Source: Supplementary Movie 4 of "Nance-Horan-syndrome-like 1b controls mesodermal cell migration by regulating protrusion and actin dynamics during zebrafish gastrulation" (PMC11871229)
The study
Nhsl1b belongs to the Nance-Horan syndrome family, whose member NHSL1 binds the WAVE complex, an activator of branched actin assembly. The authors change Nhsl1b levels in zebrafish embryos and examine mesodermal cell migration, protrusions and actin during gastrulation.

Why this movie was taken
To look at actin inside single protrusions at high time resolution. Mesodermal cells expressing Lifeact-mNeongreen (labels F-actin; shown in grey, brighter means more signal) were transplanted into unlabelled wild-type host embryos and imaged live by confocal microscopy at early gastrulation. Left panel: cell from a donor injected with control morpholino (MO Control). Right panel: cell from a donor injected with a morpholino that blocks nhsl1b translation (MO Nhsl1b). Frames are 1.3 s apart; the printed clock runs from 0 to 63,700 ms (about 64 s). The scale bars in the frames read 2 µm (the supplementary legend says 5 µm).

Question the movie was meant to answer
How do the protrusion edge and the F-actin within it move over time, and does this differ between control and nhsl1b knockdown cells?

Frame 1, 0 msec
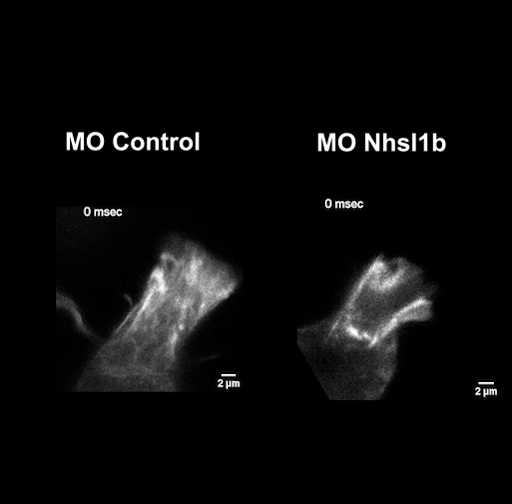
Each mesodermal cell crawls through the gastrula by pushing out an actin-filled protrusion. In migrating cells generally, Rac activates the WAVE complex, which switches on Arp2/3 to nucleate branched filaments under the front membrane. Their growth pushes the edge outward while membrane resistance and myosin pull the network rearward, so advance depends on the balance between assembly, retrograde flow and adhesion. Nhsl1b could tune this balance, because its relative NHSL1 binds WAVE. Lifeact reports where F-actin is, and the donor cells' unlabelled surroundings let a single protrusion stand out.

At the start, both cells already have a broad protrusion several micrometres wide, so knockdown has not abolished protrusion formation here. The control cell fills its protrusion with a fairly continuous F-actin meshwork, crossed by lengthwise bundles and fading into a dimmer, probably thinner, margin at the front. The knockdown cell concentrates F-actin in bundles along both flanks, a curved band just behind the front and a bright band across the base, leaving a dimmer interior. The bands may be contractile arcs, or folds where membrane is buckling or ruffling. One cell per condition and one instant cannot separate a knockdown effect from protrusion age, nor reveal flow; edge and band movement will test that.

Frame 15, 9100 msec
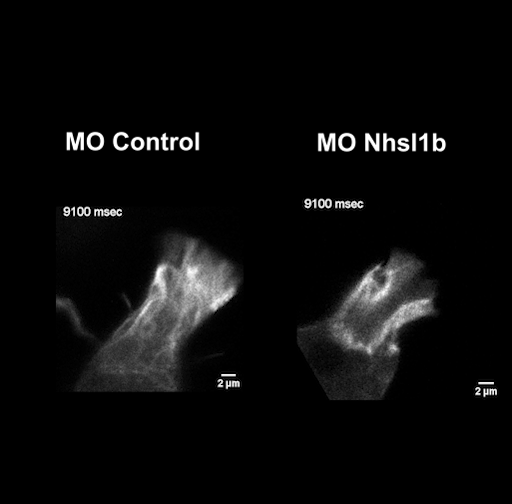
Both protrusions advance while their internal F-actin slides rearward, as expected if filaments assemble at the front and push older network back. In the control cell the edge gains about 0.5 µm, yet the hooked F-actin structure behind it retreats just over 1 µm, so the dim margin widens and shows lengthwise ribs. F-actin in the front half moves back at about 7 µm/min, so new assembly probably outpaces retrograde flow, although Lifeact shows density rather than single filaments.

The knockdown cell advances its dim lobe by just under 1 µm while the curved band retreats about 1.4 µm. F-actin in its front half flows back at about 13 µm/min, nearly twice the control speed. A dim patch at the bottom of the notch beside the lobe is fenced off by an F-actin bridge within about 5 s, and the notch above narrows to a slit. The patch keeps some F-actin signal and travels with the flow, so it is more likely a thin spot bridged or overlapped from its sides than an opening. The basal band loses its sharp bright segments and spreads, while the flank bundle broadens, suggesting remodelling or tilting through the optical plane. A small actin-rich bump also appears on the cell body beside the base.

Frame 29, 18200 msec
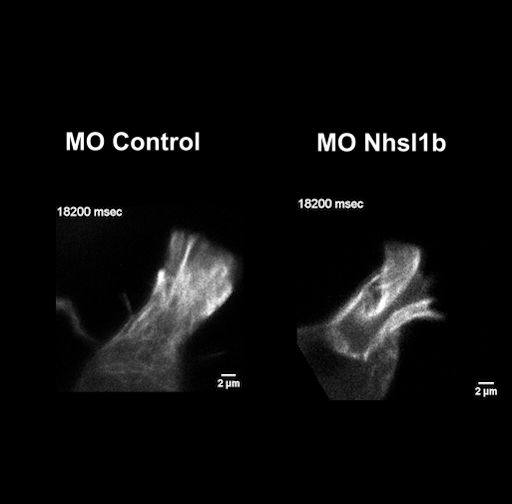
The knockdown cell keeps extending its front while its whole front sheet streams rearward, so edge advance and internal F-actin movement remain uncoupled. Its lobe gains just over 1 µm, yet the curved band travels about 2 µm rearward in 9 s. At roughly 13 µm/min the band moves with the surrounding sheet (about 12 µm/min), so it is probably carried by bulk retrograde flow rather than travelling as a separate ruffle. That is far faster than the roughly 1.4 µm/min reported in melanoma lamellipodia (PMC8478917). The slit beside the lobe closes by about 13 s. From about 14 s, the lobe's inner side acquires a sharp F-actin rim that joins the curved band, as expected if the sheet's side curls up; new bundling could look similar. The lower flank bundle resolves into two bright borders and forks at its tip, one prong extending nearly 1 µm, while the basal band moves almost 1 µm rearward and the cell-body bump fades.

The control cell also keeps advancing, by 0.5-0.9 µm, over a slower rearward flow of about 7 µm/min. Its hook retreats a further 1 µm or so as it straightens into a spike, a lengthwise bundle sharpens through the margin, and both sides draw inward slightly, suggesting local bundling or lateral contraction.

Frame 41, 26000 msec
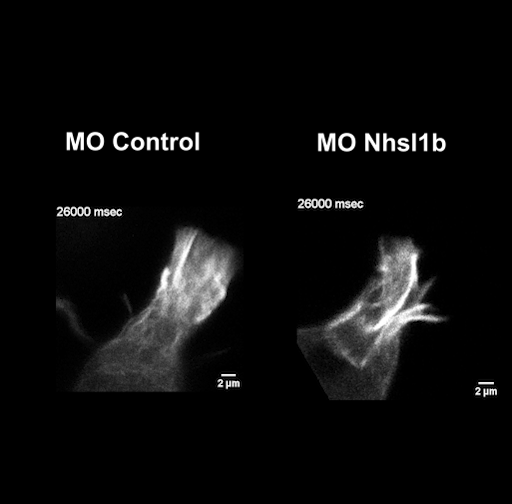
The knockdown cell now seems to convert its broad sheet into narrow, bundle-edged fingers while F-actin keeps moving rearward. Its lobe advances about 0.6 µm, yet the curved band's inner end retreats nearly 2 µm. A small actin focus on the lobe's outer side, distinct by about 22 s, drifts back at 14-16 µm/min, close to the flow of the whole front sheet (about 12 µm/min), as expected for structures embedded in one fast-flowing network. The lobe's inner rim brightens, straightens and meets the lower flank bundle, whose prongs separate as the thin sheet between lobe and bundle sharpens into a spike. Bundling, or sheets curling and retracting between supports, could explain this. The base band fades and shifts back about 1 µm into a deeper V, continuing its earlier rearward drift and so probably carried by the same flow.

The control cell advances a continuous front by another 0.6-0.7 µm while its network flows back at about 7 µm/min. Its lengthwise bundle thickens toward the front, while side F-actin moves inward and rearward by up to about 1 µm, so the protrusion narrows without splitting.

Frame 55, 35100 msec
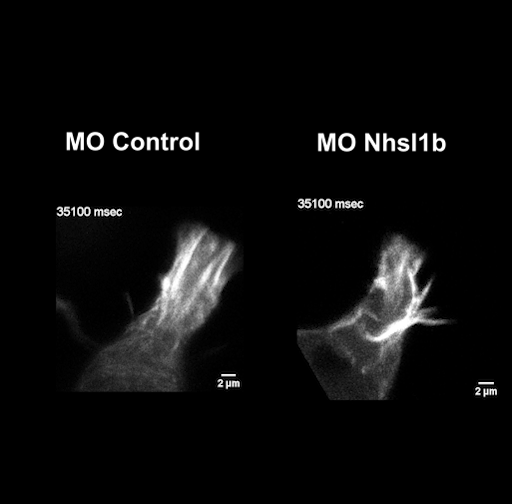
The control cell keeps advancing its front and organises its network lengthwise. Most of the edge gains 0.5-0.7 µm, the first bundle thickens, and by about 30 s two more become distinct on the opposite side, reaching nearly to the front. The bright side band fades as they appear. Parallel assembly or narrowing of the sheet could bring filaments together, so bundling alone does not distinguish the knockdown. Rearward flow, at about 8-9 µm/min, is the fastest so far in this cell.

The knockdown cell keeps assembling a dim, newly rounded front while older F-actin flows away from it: the lobe gains just under 0.5 µm as the front end of its inner rim retreats about 2 µm, and the outer focus brightens and retreats nearly 2 µm. These speeds, about 12-13 µm/min, match the whole front sheet, so flow still outruns the control's. The rim merges with the lower bundle into a backward-hooked arc, probably gathered by flow or contraction. One lower prong dims while the other extends slightly, so the fingers have different fates. The basal V drifts back about 0.6 µm and breaks up, as expected if older network disassembles at the rear.

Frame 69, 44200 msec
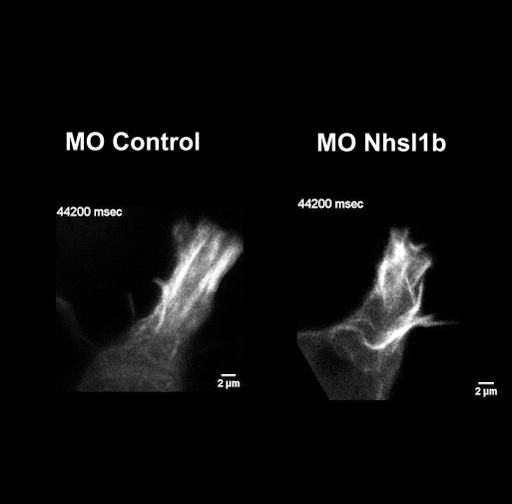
The knockdown cell still extends its front, by just under 1 µm, but rearward flow across its front sheet slows from about 12 to 8 µm/min, close to the control's 7-8. Stronger coupling to adhesions or slower assembly could each do this. Meanwhile the leading sheet breaks up into a narrow, notched tip, a small hooked projection beside it by about 43 s, and an outward-growing corner. F-actin gathers into a bright focus just behind the tip, which could be dense new assembly, local bundling or a folding sheet. The older outer focus also slows, to roughly 7 µm/min, then gives way to a long flank bundle. The hooked arc thins into straight strands, as if stretched, while the upper finger shortens and swings toward the lobe. The sideways fingers consolidate into one, and the base of the lower bundle retreats about 1 µm.

The control cell also loses some front continuity while advancing up to about 1 µm: a dim lobe bulges at one corner, separated by a notch, and a short side spike emerges. However, its bundles lengthen or merge while staying parallel. The difference now looks more like network order and stability than whether the edge can advance.

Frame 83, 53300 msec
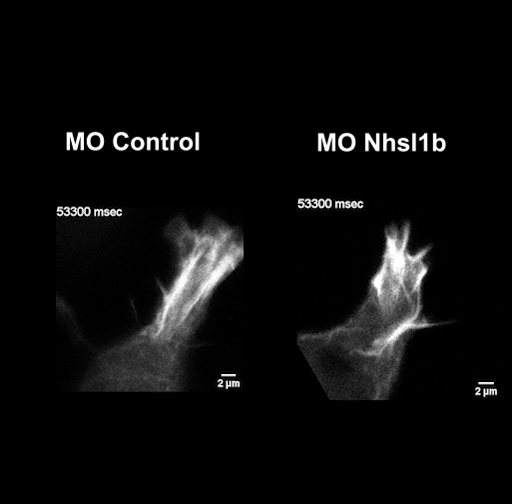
The knockdown cell turns its leading sheet into separate F-actin-rich fingers. The notch at the tip deepens from about 48 s, leaving two prongs that extend up to 1 µm, and the small hooked projection beside them straightens into a finger. Parallel filament growth could drive this, but retraction of the thin membrane between the prongs may contribute. The dense F-actin behind the tip elongates rearward while the outer flank bundle condenses into a bright knot, probably through continuing flow or local contraction. The neighbouring corner retracts about 1 µm, so advance is now split among small, independent sites. At the base, the curved strand fades and the remaining bundle shortens and straightens, suggesting disassembly or released tension, while the sideways finger persists.

The control cell, by contrast, spreads dim, broad lobes beyond its bundles. The corner lobe widens outward by about 1 µm as the bundles' front ends recede slightly and their bases shift rearward. Its notch broadens into a clear gap, so its front now divides too, but into smooth sheets rather than fingers. Fresh sheet assembly probably continues above an ordered network that flows rearward at about 7 µm/min, similar to the knockdown at this time.

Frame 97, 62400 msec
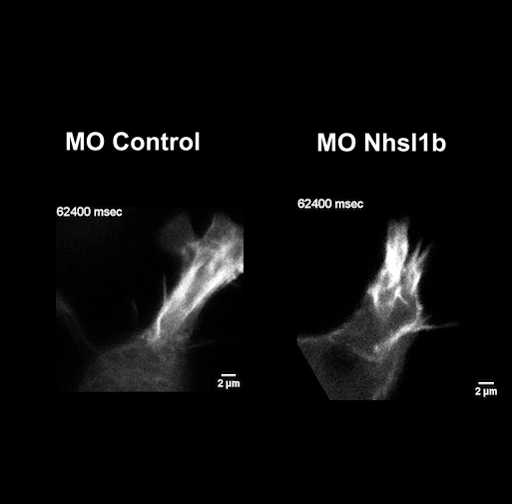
Both cells keep renewing their fronts while older F-actin moves rearward, but they arrange the new growth differently. The control cell pushes two dim, broad, smooth lobes outward by roughly 0.5 µm each. The gap between them deepens into a V about 1 µm further back. Its base recedes at about 8 µm/min, the speed of the network behind it, so assembly has probably stopped there and flow carries the edge back. Behind the lobes the bundles stay aligned, one bending sharply at its base, perhaps compressed by flow, while a side spike lengthens and swings upright.

The knockdown cell fills the gap between its two front prongs, leaving a dense, blunt column of similar width. This suggests new assembly between them and shows that splitting can reverse. Yet the cleft beside the column deepens as the neighbouring corner narrows into thin spikes. The outer knot retreats about 1 µm (roughly 8 µm/min), in step with the sheet around it, and short, angled strands gather behind the column, probably where flowing bundles converge or buckle. The basal bundle dims, suggesting continued disassembly.

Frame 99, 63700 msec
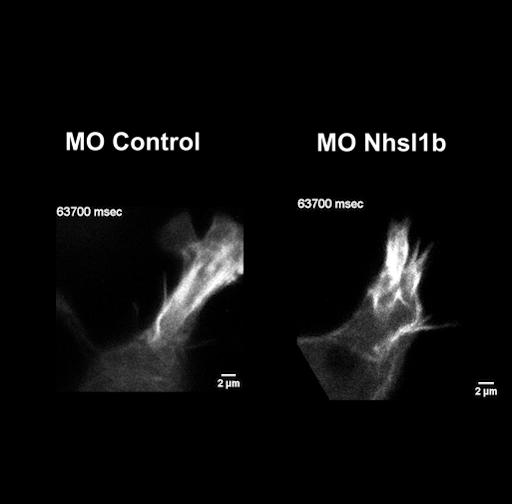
Neither cell visibly reorganises in this last 1.3 s, but flow continues: averaged over the front, F-actin moves rearward about 0.2 µm in the knockdown cell and about 0.1 µm in the control. The knockdown cell keeps its blunt column, neighbouring spikes and angled strands, while the control cell keeps its two smooth lobes above aligned bundles, so these arrangements outlast a single frame.

Over the minute, both cells advanced their front by about 5 µm while older F-actin moved rearward, so the knockdown cell did not lose the ability to protrude. What differed was flow and architecture: the knockdown front flowed nearly twice as fast as the control's until about 35 s, then at a similar speed, and its sheet repeatedly split and condensed into fingers, whereas the control cell advanced mainly as thin sheets over parallel bundles. Nhsl1b probably helps keep the leading sheet coherent, perhaps by tuning WAVE-driven branching or its coupling to adhesion. One cell per condition cannot establish that, and Lifeact cannot tell branched from bundled assembly; flow would need tracking in many more cells.

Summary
Mesodermal cells push their edge out by assembling F-actin at the front while older network moves rearward. Both cells did this for the full minute, each gaining about 5 µm. The control cell advanced steadily, 0.5-0.9 µm every 9 s, over a network flowing back at 7-9 µm/min. It gathered that network into parallel bundles (distinct by 35 s) and narrowed its protrusion by nearly half over the movie. From about 42 s a dim lobe bulged at one corner; by 53 s a gap separated two smooth lobes, and it deepened into a V by 62 s.

The knockdown cell extended a lobe from the start while its whole front sheet, including a curved F-actin band, swept back at 12-13 µm/min (0-35 s). It turned its broad sheet into bundle-edged fingers and a hooked arc (18-35 s). Flow then slowed to 8-9 µm/min as the tip notched (44 s), split into two prongs (53 s) and refilled as a dense column beside a cleft and spikes (62 s). Speeds and distances assume the 2 µm bars; a 5 µm bar would multiply them by 2.5. In the companion coverslip movie, whose bar is 5 µm, F-actin flows at about 7 µm/min, like the control here, which weakly supports the 2 µm bars.

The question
The movie answers partly. Both edges advance by a similar distance, and F-actin moves rearward in both. Flow differs for part of the time: in the front half it is nearly twice as fast in the knockdown until 35 s (about 12-13 versus 7-9 µm/min), then similar. The edge does not advance correspondingly less, so the knockdown probably assembles more F-actin early on, or couples it less to its surroundings while assembling it. Order also differs: the control keeps aligned bundles behind smooth sheets (35.1, 53.3 and 63.7 s), while the knockdown splits and spikes (35.1, 53.3 and 63.7 s). Both fronts divide, so splitting alone is not diagnostic. One cell per condition, seen in one optical plane, cannot assign either difference to Nhsl1b.

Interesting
The knockdown cell's fast early flow contrasts with melanoma cells, where losing NHSL1 slowed flow and left protrusion speed unchanged (PMC8478917). Zebrafish Nhsl1b may act differently, or this cell may be unusual. Confidence is moderate that flow differs here and low that knockdown causes it; track flow in many cells, with rescue by morpholino-resistant nhsl1b.

The knockdown cell's sideways finger keeps its tip nearly fixed from 35 to 64 s while nearby F-actin is remodelled. It may be adhered to a neighbour or matrix. Confidence is low to moderate; label host membranes and an adhesion marker, or cut the finger by laser and look for recoil.

The control cell's V between lobes recedes at about the speed of its network (53-62 s), as expected if assembly stops locally and flow carries the bare edge back. Lateral contraction pulling the lobes apart is an alternative. Confidence is low to moderate; image Lifeact with a WAVE or Arp2/3 reporter and ask whether it leaves the edge before a notch forms.

